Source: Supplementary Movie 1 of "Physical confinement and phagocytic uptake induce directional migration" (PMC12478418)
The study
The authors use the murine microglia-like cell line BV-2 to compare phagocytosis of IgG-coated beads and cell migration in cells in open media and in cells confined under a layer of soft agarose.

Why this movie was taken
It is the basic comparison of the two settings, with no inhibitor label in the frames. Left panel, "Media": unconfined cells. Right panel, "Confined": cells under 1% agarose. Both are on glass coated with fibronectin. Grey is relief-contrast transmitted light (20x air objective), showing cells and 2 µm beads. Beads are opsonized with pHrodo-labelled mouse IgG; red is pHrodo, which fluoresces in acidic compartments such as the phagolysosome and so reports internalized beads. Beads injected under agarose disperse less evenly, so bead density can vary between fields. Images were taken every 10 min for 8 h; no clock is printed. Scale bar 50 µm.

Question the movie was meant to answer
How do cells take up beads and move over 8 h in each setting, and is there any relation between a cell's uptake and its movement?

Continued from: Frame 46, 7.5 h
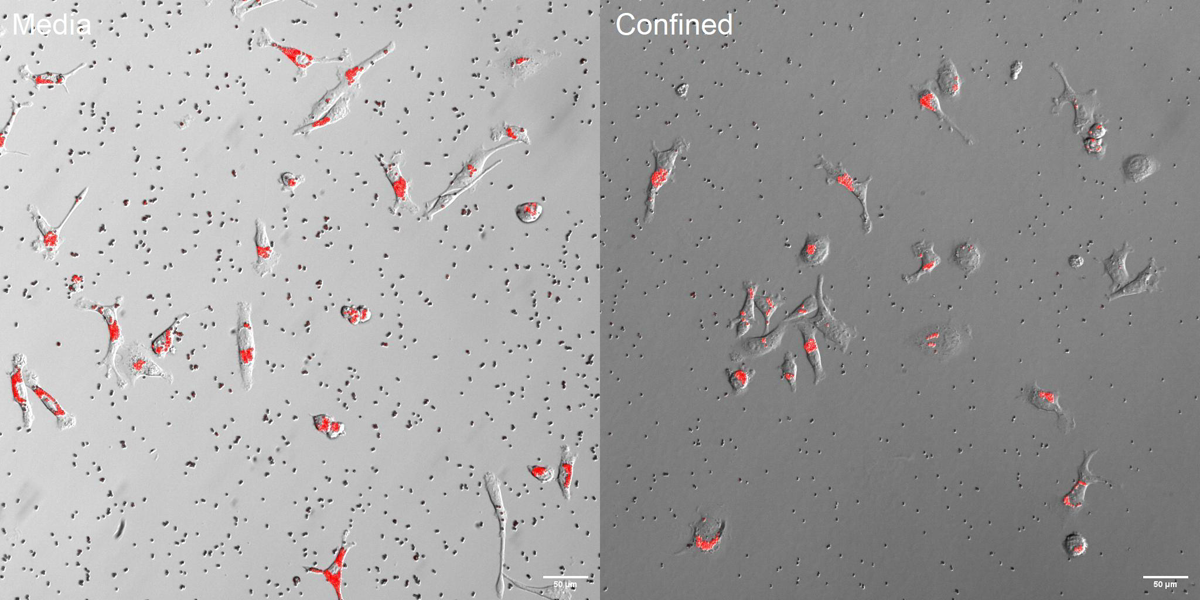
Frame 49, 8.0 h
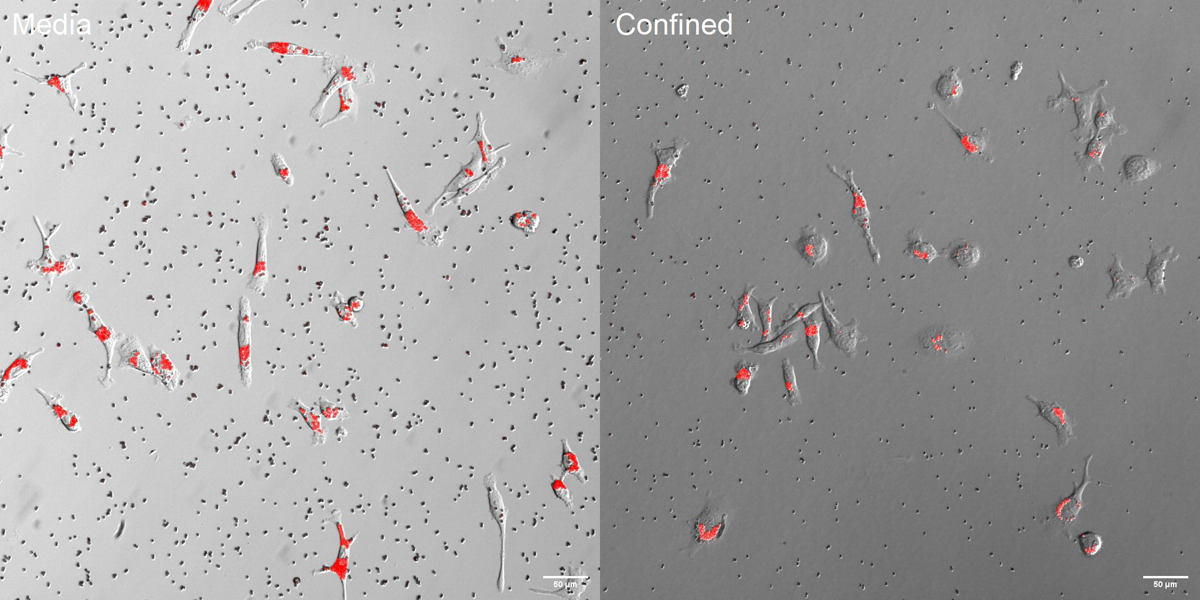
Strong cargo and a soft roof still permit fast, directed migration. The strongly loaded upper confined cell turns its former tail into a front: the tip begins to fan out at 7.7 h, before the body has moved, spreads into a broad, thin lamella by 7.8 h, and the body and phagosomes travel about 65 µm within the half hour, leaving a new thin tail. That order suggests actin-driven protrusion, then contractile advance. A loaded neighbour makes a similar fan but it collapses by 8.0 h, and the cargo advances only about 25–30 µm; probably the front was not stabilized. The corner cell now lies about 105 µm from where it was at 2.5 h. Rounded cells still stay local, and the weakly loaded pair separates, supporting division. The smallest of the three sibling bodies turns granular, probably dying.

In media, the two-lobed cells respread as pHrodo-containing bodies, and another round cell becomes two-lobed from 7.7 h, all consistent with division sharing phagosomes. A loaded spindle moves about 40 µm.

Beads around unconfined cells are now almost twice as dense as those under agarose, where they have declined since mid-movie, a full reversal of the initial supply. Over 8 h, load alone has not predicted movement by eye; testing a link needs tracking that accounts for division and bead density.

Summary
BV-2 cells crawl over fibronectin and engulf IgG-coated beads, tasks that draw on shared actin machinery. Fcγ-receptor uptake and lysosomal fusion are known from other phagocytes; here, strong pHrodo follows bead contact, consistent with acidification. Few unconfined cells carry beads at 0 h, while under agarose one cell shows bright pHrodo and a few show dim spots. By 1–2.3 h many cells in both settings are positive, and their cargo becomes clustered, probably by intracellular transport as well as cell contraction. From 2.3 to 5.5 h loaded cells repeatedly elongate, retract and repolarize. In media, several travel by advancing a front and pulling in a slow rear. Under agarose, most reshape near their starting places, but one loaded cell creeps about 105 µm from 2.5 to 8 h and another runs 60 µm back and forth. Cells divide in both settings: in media from about 0.7 h, and under agarose from about 3.3 h, usually after a burst of blebbing that mimics death. The roof seems to reduce movement without abolishing it; nothing here shows that cargo does.

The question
The movie answers this partly. Total pHrodo area is higher under agarose until about 2.7 h, then rises further in media, to two to three times the confined value by 8 h. Bead supply changes in the same order: three to four times more beads lie under agarose at 0 h, the fields are about equal at 2–3.5 h, and unconfined cells have nearly twice as many by 8 h. Supply could therefore explain much of the difference. In the vehicle-control pair of another movie from this study, the bead-rich confined field shows more pHrodo than its bead-poor media field, and cytochalasin D nearly abolishes the signal, so uptake needs actin. Earlier BV-2 work with iC3b beads also had to match bead density before comparing settings (PMC13076747).

Tracked pHrodo clusters move a median of about 16 µm per hour in media and 10 µm under agarose, which fits reduced net migration under the roof. Within each setting, load and displacement are at most weakly and positively related (rank correlation about 0.25 after 3 h, from repeated measures on few cells), so there is no sign that full cells slow down. Heavily loaded unconfined cells include a migrant and the nearly stationary right-edge spindle (2.3–5.5 h), and loaded confined cells include travellers and stationary cells. Whole-cell tracking in density-matched fields is needed.

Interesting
Dividing cells share phagosomes. The right-edge unconfined cell is two-lobed at 6.5 h and two separate loaded cells by 7.5 h. In macrophage-like cells, ingested beads are partitioned as expected by chance (PMC2535564). Division could dilute load without changing uptake. I am fairly confident; nuclear labelling and lineage tracking would measure partitioning and whether load delays mitosis.

Confined mitosis may be disturbed. The most heavily loaded round cell (4.5–6.2 h) gives two spreading cells and a third small body that turns granular at 7.8–8.0 h. Confinement increases multi-daughter division in other cells (PMC3382600), but a shed fragment or chance is possible in one event; confidence is low. Chromosome imaging in many cells would decide.

Some confined cells move without getting far, swapping front and rear (6.5–8.0 h), while the corner cell keeps its direction. The roof might favour unstable polarity, but contact with neighbours could also cause reversals. The reversals are clear, their cause is not. Faster imaging of actin and myosin reporters, in isolated cells under different agarose stiffnesses, could separate these.

Some cells hold almost no pHrodo. Several confined ones lie where beads are sparsest, so low encounter is the simplest explanation. The long-tailed unconfined cell at the bottom instead carries several dark beads from about 6 to 8 h with only traces of signal; they may be surface-bound or slow to acidify. Confidence is moderate to low; an inside–outside bead assay and a pH-independent bead label would distinguish these.

